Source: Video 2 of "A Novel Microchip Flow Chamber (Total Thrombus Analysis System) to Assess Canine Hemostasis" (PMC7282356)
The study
The authors test a microfluidic instrument (T-TAS), which passes whole blood through coated channels at set shear rates, on blood from dogs with bleeding disorders and healthy dogs, alongside conventional clotting and platelet tests.

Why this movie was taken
It compares dogs differing in von Willebrand factor (VWF) in the platelet chip (PL-chip; 40 µm wide and deep channels coated with type I collagen, separated by channel dividers). Hirudin-anticoagulated whole blood is perfused at 37°C from right to left at medium shear (2000 s−1). Camera video without a described stain or fluorescent marker. Five labelled panels, one dog each. Top, left to right: healthy control; VWD Type1c (carrier of a VWF mutation, normal VWF level); VWD Type1 (low VWF). Bottom: VWD Type1c (second carrier); VWD Type3 (no detectable VWF). Playback is 16× normal speed; no clock or scale bar is visible in the supplied frames.

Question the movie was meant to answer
Does material build up in the channels during flow, where and in what form, and does this differ between the dogs?

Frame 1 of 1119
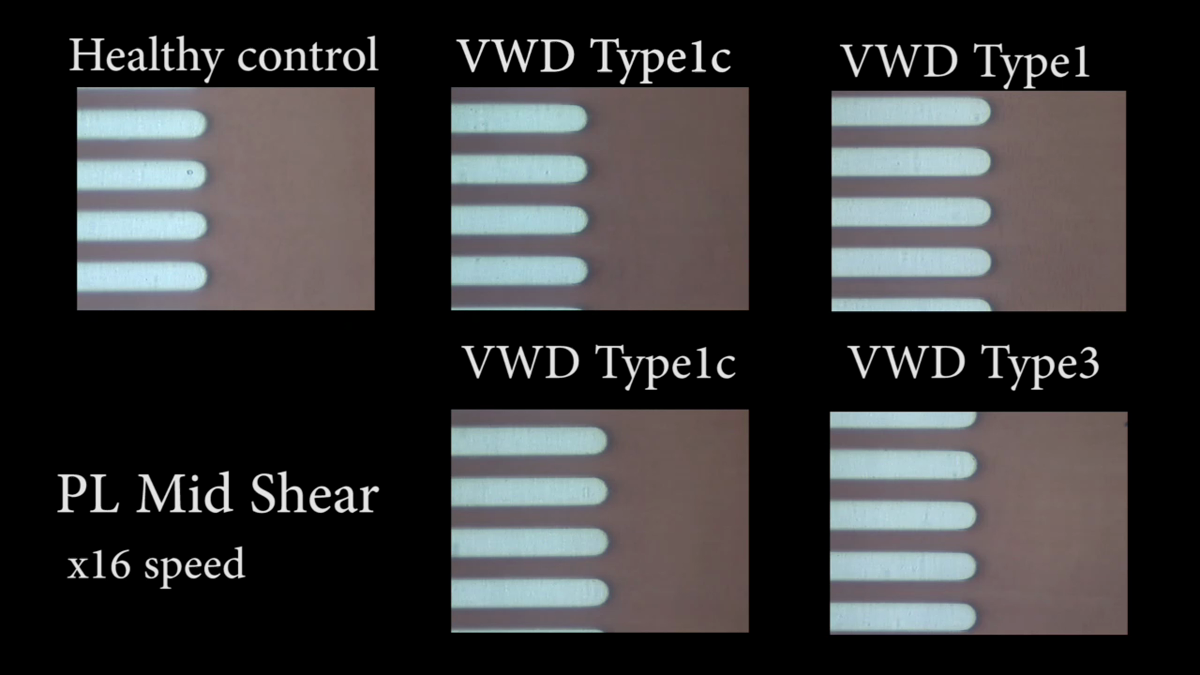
Each panel holds one dog's whole blood, flowing from an open inlet region into narrow collagen-coated channels between solid dividers, which mimic a small vessel with its matrix exposed. Because hirudin blocks thrombin, thrombin-driven fibrin formation should be suppressed, so any plug that grows should be mainly platelets. From other work, at 2000 s⁻¹ platelets pass too quickly for their collagen receptors alone to capture them efficiently. Plasma VWF binds the collagen, is stretched by shear, and exposes sites that platelet GPIb grips briefly. The slowed platelets then signal through GPVI, release ADP and thromboxane, and activate integrin αIIbβ3, which links them to one another through fibrinogen and VWF. The five dogs therefore test how much VWF this capture step needs, with Type3 removing it and the Type1c carriers having normal levels.

For now, blood fills the inlet and every visible channel in all five panels, with red-cell absorption giving an even dark tone against the clear dividers. No pale deposits interrupt the blood along the walls or at the rounded divider tips, so no dog shows a resolvable aggregate. Single adherent platelets or a thin first layer could be present unseen, and a still frame cannot show flow speed.

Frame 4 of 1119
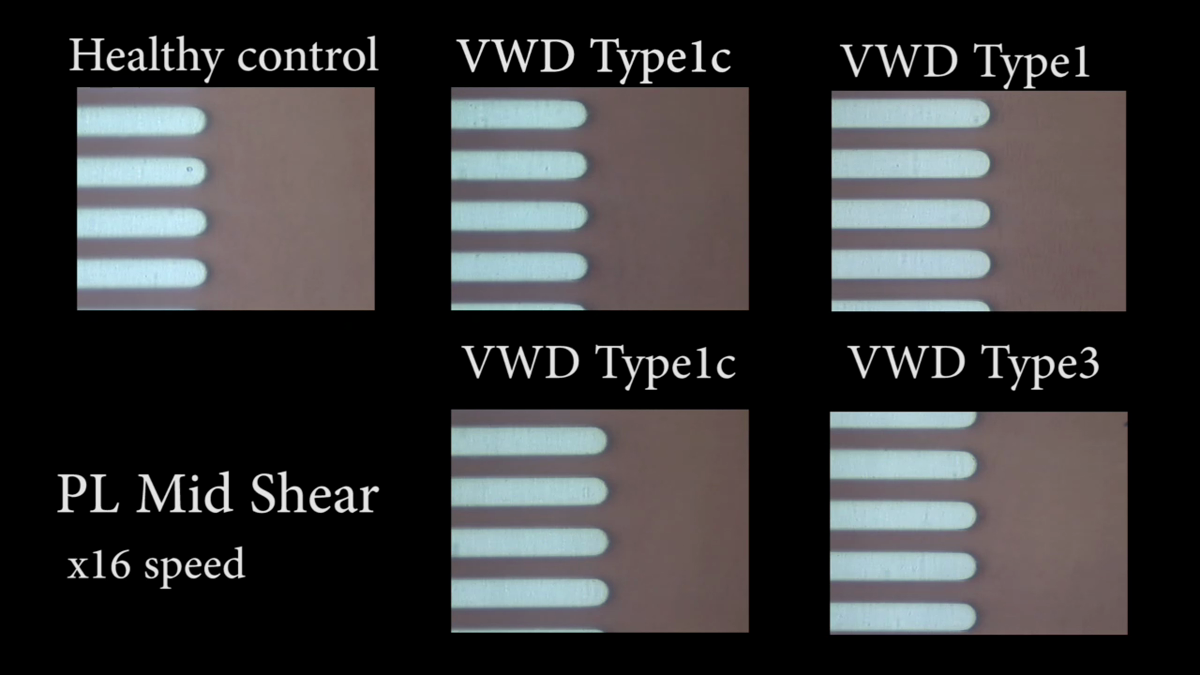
No dog's platelets have built a visible aggregate over these three frames. Blood still fills the channels and surrounds the divider tips without pale deposits in any panel, including the healthy control. The dividers in three panels move slightly as rigid sets, which is a shift of chip or camera and not growth on the walls.

The absence of any difference between dogs says nothing yet about VWF. Even at 16× playback, three frames probably cover only a few seconds of perfusion. In other collagen flow assays, VWF binding and the first platelet tethers can begin within seconds, but aggregates large enough to displace red cells take longer, because captured platelets must activate and recruit others. That early capture may be under way in the dogs with VWF, but single platelets or a thin layer would not be resolved here.

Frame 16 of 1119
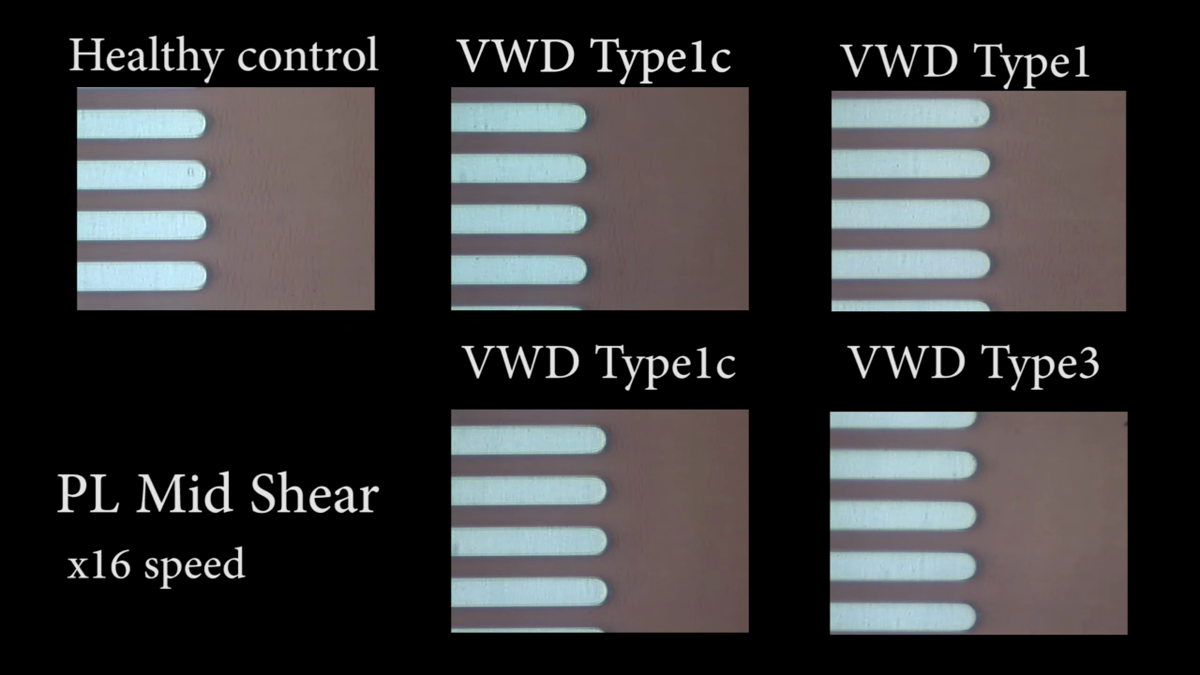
Platelets have still not built a visible aggregate in any dog. Blood fills the channels to the walls and surrounds the divider tips without pale deposits, from the healthy control through to Type3.

Fine streaks emerge in the healthy control's inlet, but they are poor evidence of platelet capture. They appear as the divider edges sharpen, so refocusing onto a chip surface probably revealed them. They also run across the flow, and similar lines cross the dividers, where no blood flows, so surface texture is more likely than strings of platelets, which shear would usually draw out downstream. A contribution from the collagen coating or a sparse first platelet layer cannot be excluded.

This interval probably adds only several seconds of perfusion. Any VWF-dependent tethering in the control, Type1c and Type1 dogs therefore remains below what this view resolves, and Type3 cannot yet be distinguished from them.

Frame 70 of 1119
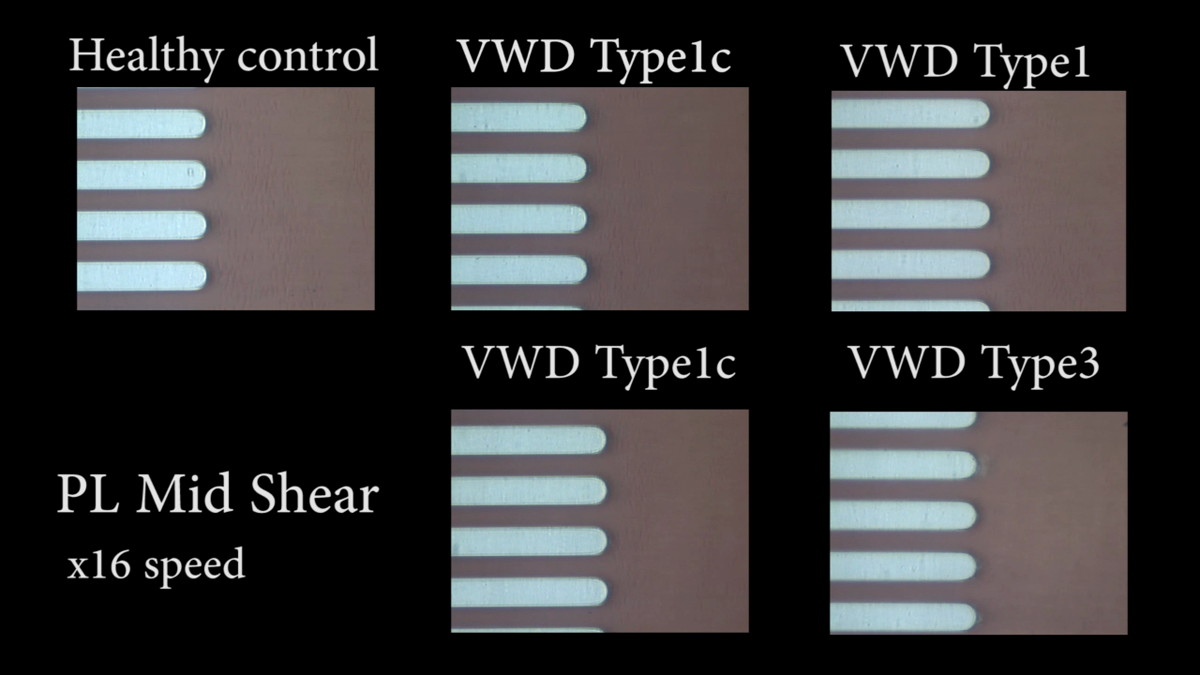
The Type3 dog, which lacks VWF, shows the first deposit in any panel. A small, pale, irregular patch appears at one divider tip late in the interval and persists, with a fainter one at a lower tip. Blood splits and slows at these stagnation points, so platelets could bind collagen there directly through GPVI and α2β1 without VWF. Trapped cell clumps or debris could look the same. No dog's channels are visibly narrowed.

The fine cross-flow streaks in the healthy control's inlet become clearer and more widespread while its divider edges stay equally sharp, so refocusing does not explain this further increase. The streaks keep their places, as collagen fibres, platelets lined up along them, or plain surface texture all would. Fine contrast also rises somewhat in the other dogs, about equally in the two Type1c carriers and slightly in Type3, whose panel is less sharply focused. The streaks therefore give no reliable ranking of VWF-dependent capture, although a sparse platelet layer on the collagen remains possible.

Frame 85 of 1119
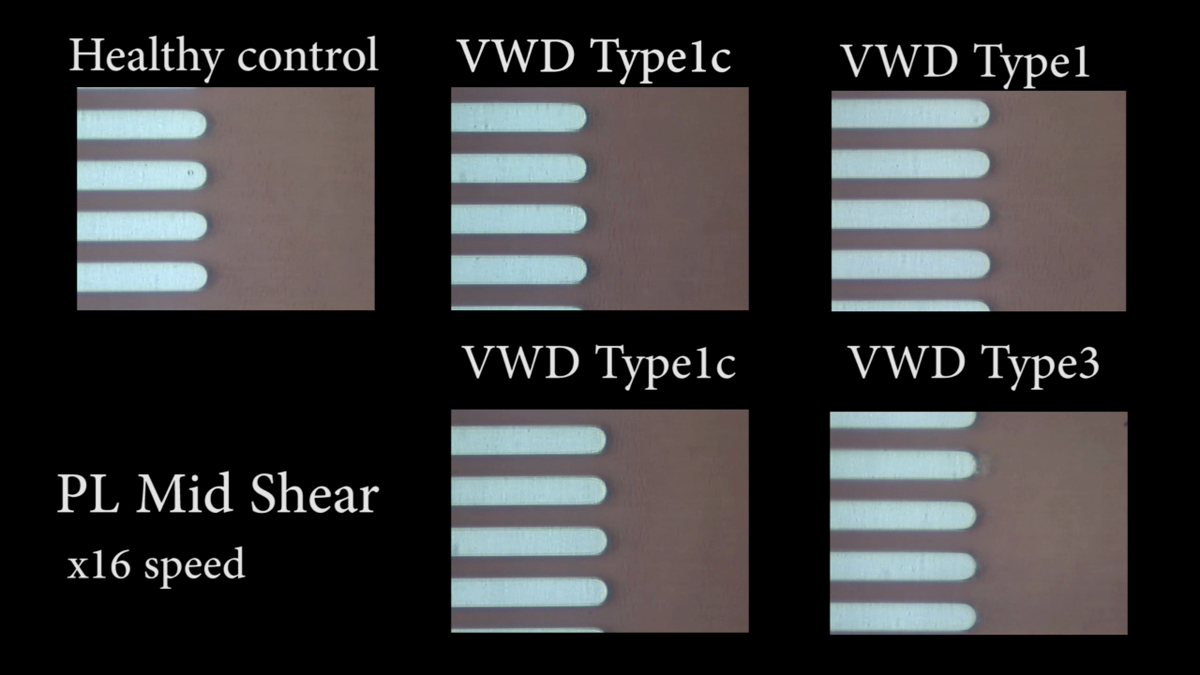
No dog's platelets have yet built an aggregate that displaces red cells inside a channel, and blood still fills every channel to the walls. In the healthy control, the cross-flow streaks fade abruptly as the divider outlines soften, so the focal plane has moved off the surface carrying them. This is no evidence that platelets detached, and it shows again that streak strength cannot rank VWF-dependent capture between dogs, although a thin platelet layer on collagen remains possible.

The Type3 dog's irregular patch stays anchored at the same divider tip and is somewhat more distinct, while the fainter one lower down is hard to make out. Holding its place against oncoming blood suggests adhesion or wedging at the stagnation point, where local flow is slow. Platelets binding collagen directly could do this without VWF, but a lodged cell clump or debris fits equally well. One isolated patch does not show that Type3 blood is forming thrombi along its channels.

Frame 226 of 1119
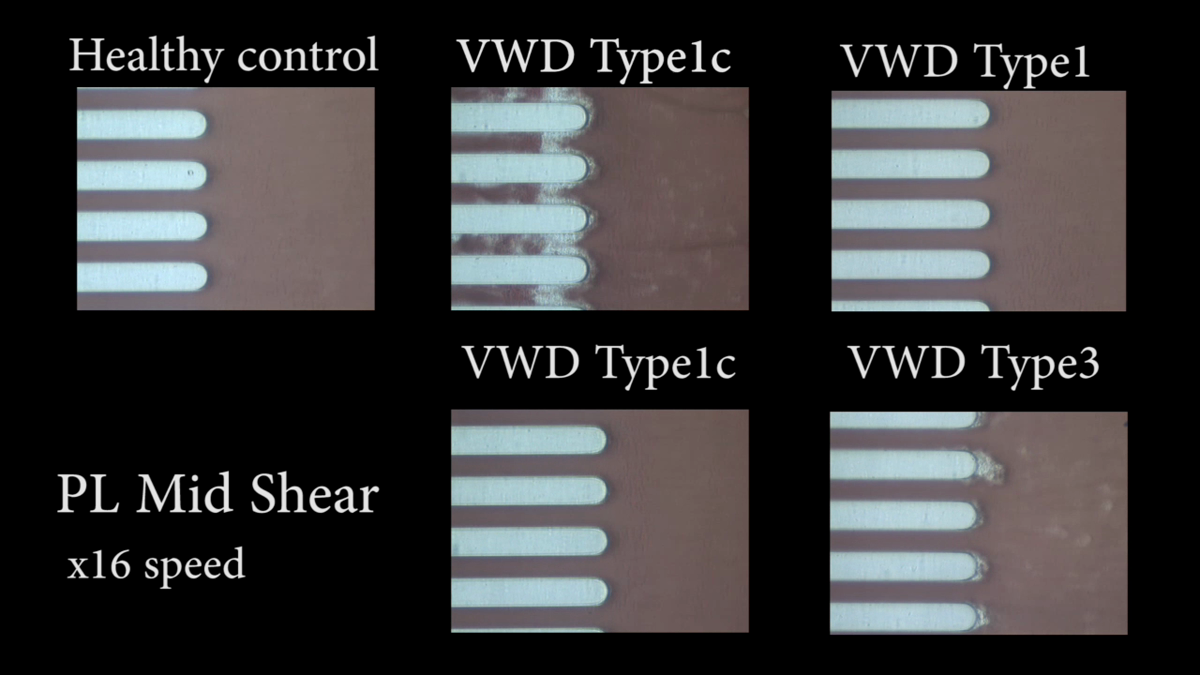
The first Type1c carrier's platelets have begun building aggregates large enough to displace red cells. Faint pale specks first stay anchored in the wide inlet, then pale material rims the divider tips and flanks, bridges the channels just inside their mouths, and finally forms patches farther downstream, covering about a third of the visible channel area. This speed after a quiet start fits self-amplifying recruitment: VWF-tethered platelets activate on collagen, release ADP and thromboxane, and bind more platelets through αIIbβ3. Faster flow at the narrowing probably favours VWF-GPIb capture, although the earlier inlet specks show that adhesion is not confined there. Dark, shifting streams in the inlet suggest uneven red-cell flow, perhaps as channels become obstructed.

The Type3 dog's deposits instead enlarge upstream from several divider tips, with faint specks in the inlet, while its channels remain clear. Growth at several tips makes lone lodged debris less likely. Direct collagen binding in slow stagnation flow could explain it, though arriving clumps could contribute.

The healthy control, Type1 and second Type1c dogs still show no clear aggregates, so onset does not follow VWF level. Platelet reactivity, blood counts or unsynchronised recordings may contribute.

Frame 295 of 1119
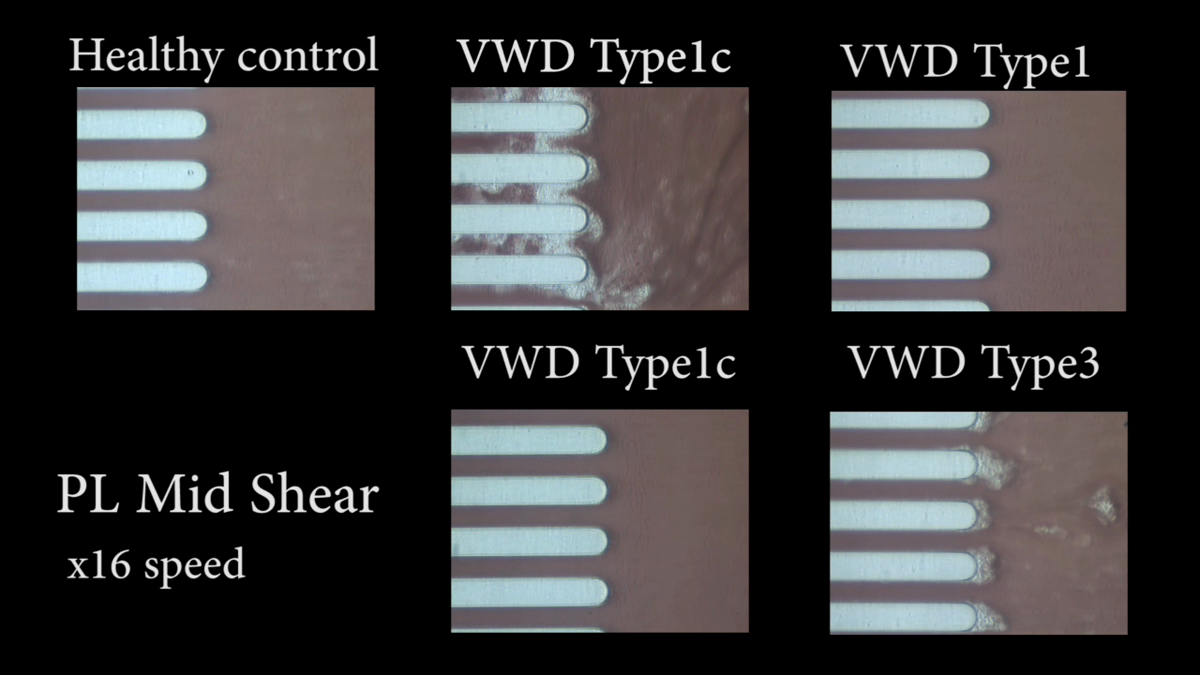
The first Type1c carrier's blood loses one plug and then redirects flow through the reopened channel. The pale band across its lowest visible mouth disappears abruptly, leaving red cells there, while neighbouring bands persist. Shear and upstream pressure probably tore the aggregate free, since without thrombin it lacks fibrin reinforcement. Dark streams then converge on this opening, supporting the obstruction suggested earlier. Concentrated flow should raise local shear and platelet delivery, favouring VWF-GPIb capture. A new deposit soon anchors just upstream of the mouth, enlarges, and by the end reaches back toward it.

The Type3 dog's tip deposits thicken upstream, and a separate clump settles in the wide inlet and holds its position. Its channels still carry red cells. This pattern fits VWF-independent adhesion where flow is slower, although preformed clumps may contribute.

The control, Type1 and second Type1c dogs still lack definite aggregates; the control's faint inlet specks are inconclusive.

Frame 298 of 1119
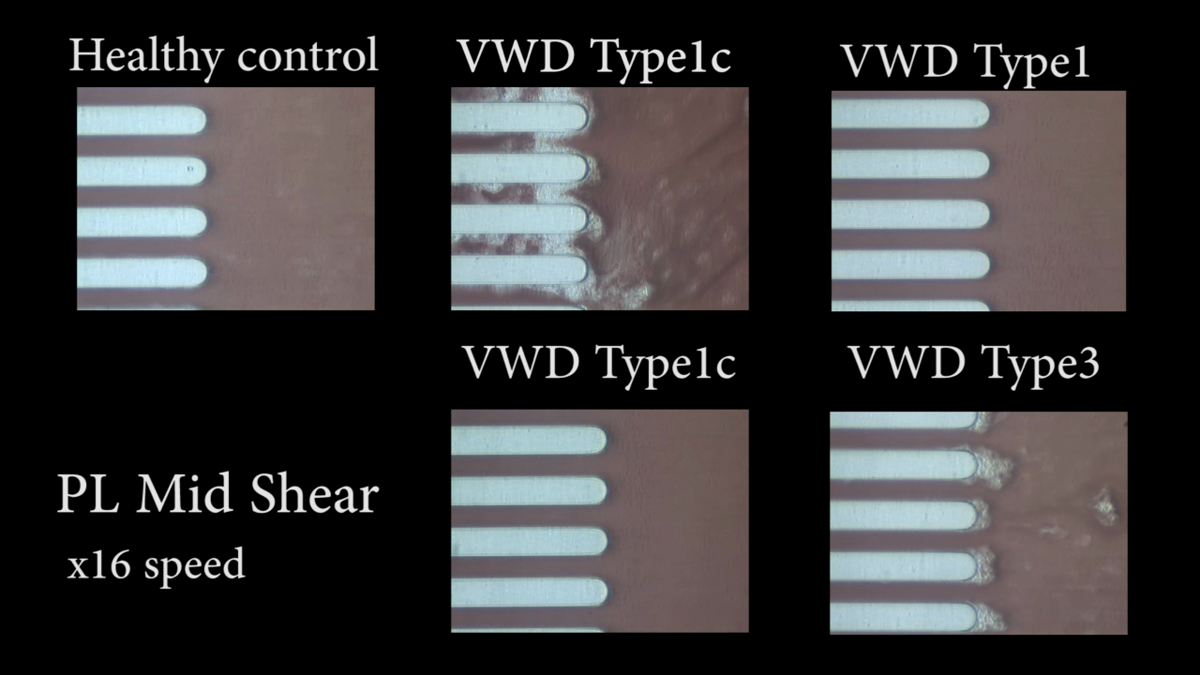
The first Type1c carrier's aggregates stay anchored while the blood around them rearranges. The dark streams in its inlet weaken and change course within these three frames, but the pale bands across the channel mouths, the downstream patches and the newer deposit at the lowest mouth keep their places and nearly the same outlines. This supports reading the streams as moving red cells finding paths past partly obstructed channels, and the pale material as platelets held to collagen and to one another, probably through activated αIIbβ3. No further plug is lost.

The Type3 dog's tip deposits and inlet clump also hold against the flow, with at most slight changes in outline, and red cells still fill its channels.

The control's dividers shift together, a movement of the chip or camera. Its faint inlet specks remain inconclusive, and the Type1 and second Type1c dogs still show no definite aggregates. Only about a second or two of perfusion has probably passed, too little for visible growth.

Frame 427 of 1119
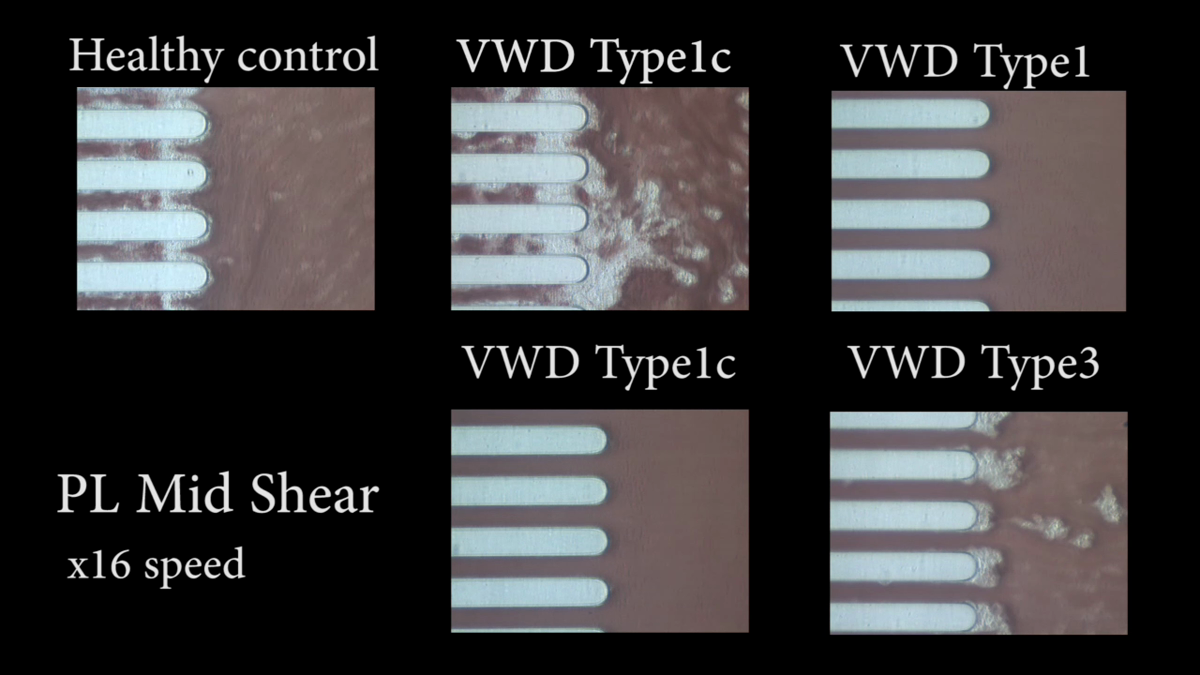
The healthy control's platelets now build occluding aggregates. After a long quiet phase, pale material quickly rims the divider tips, bands the channel mouths and then appears in patches downstream. This repeats the first Type1c carrier's sequence, consistent with VWF-GPIb capture where flow accelerates, followed by ADP, thromboxane and αIIbβ3 recruitment.

That carrier's lowest mouth first clears again as the deposit's connection to it disappears. Aggregates then grow in the inlet as spokes converging on this opening, probably along streamlines where diverted blood delivers platelets. They later thicken into blunter clumps and merge into a mass across the mouth, probably raising its resistance to flow, though red cells persist between deposits.

The Type3 dog's platelets roughly double the area of the tip deposits and inlet clumps, while the channels stay clear. Channel plugging in dogs with normal VWF thus contrasts with slow-flow adhesion in the dog without it. But the second Type1c carrier, with normal VWF, still shows no aggregates, like the Type1 dog, so VWF level alone does not explain onset.

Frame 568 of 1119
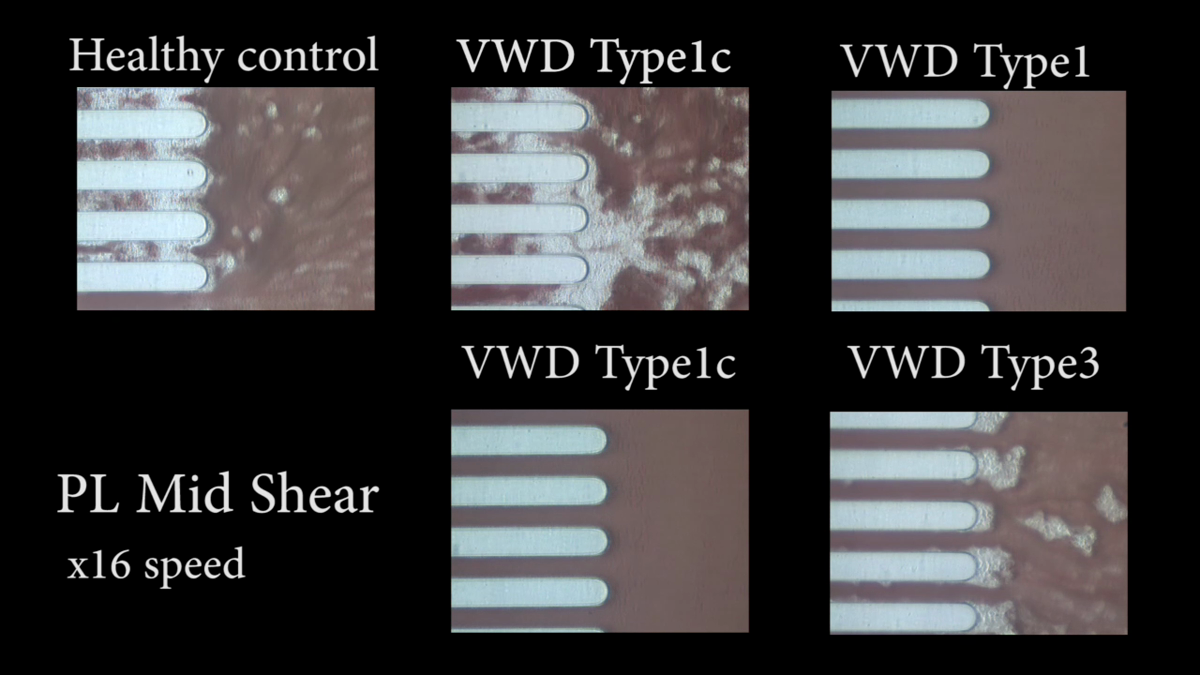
The healthy control's platelets now build aggregates in the wide inlet as well as in the channels. Several inlet specks that I called inconclusive stay anchored and enlarge into compact clumps, so they are probably real adhesion sites that recruit arriving platelets. Late in the interval, the pale plug at the control's lowest visible mouth recedes and then disappears, leaving red cells there. Streaks and dark streams in the inlet then fan toward that opening, as in the first Type1c carrier. Hirudin-treated plugs, lacking fibrin, probably yield to pressure building upstream, and the freed channel draws the diverted blood.

That carrier's aggregates multiply and elongate upstream along converging paths, while the lower flank of its inlet mass thins, suggesting growth and erosion together.

The Type3 dog's deposits keep their places and continue to grow, gaining roughly two-fifths in area as the inlet clumps broaden and the lower tip deposits reach upstream. Its channels stay open. The Type1 and second Type1c dogs still show no aggregates, so VWF level still does not explain onset.

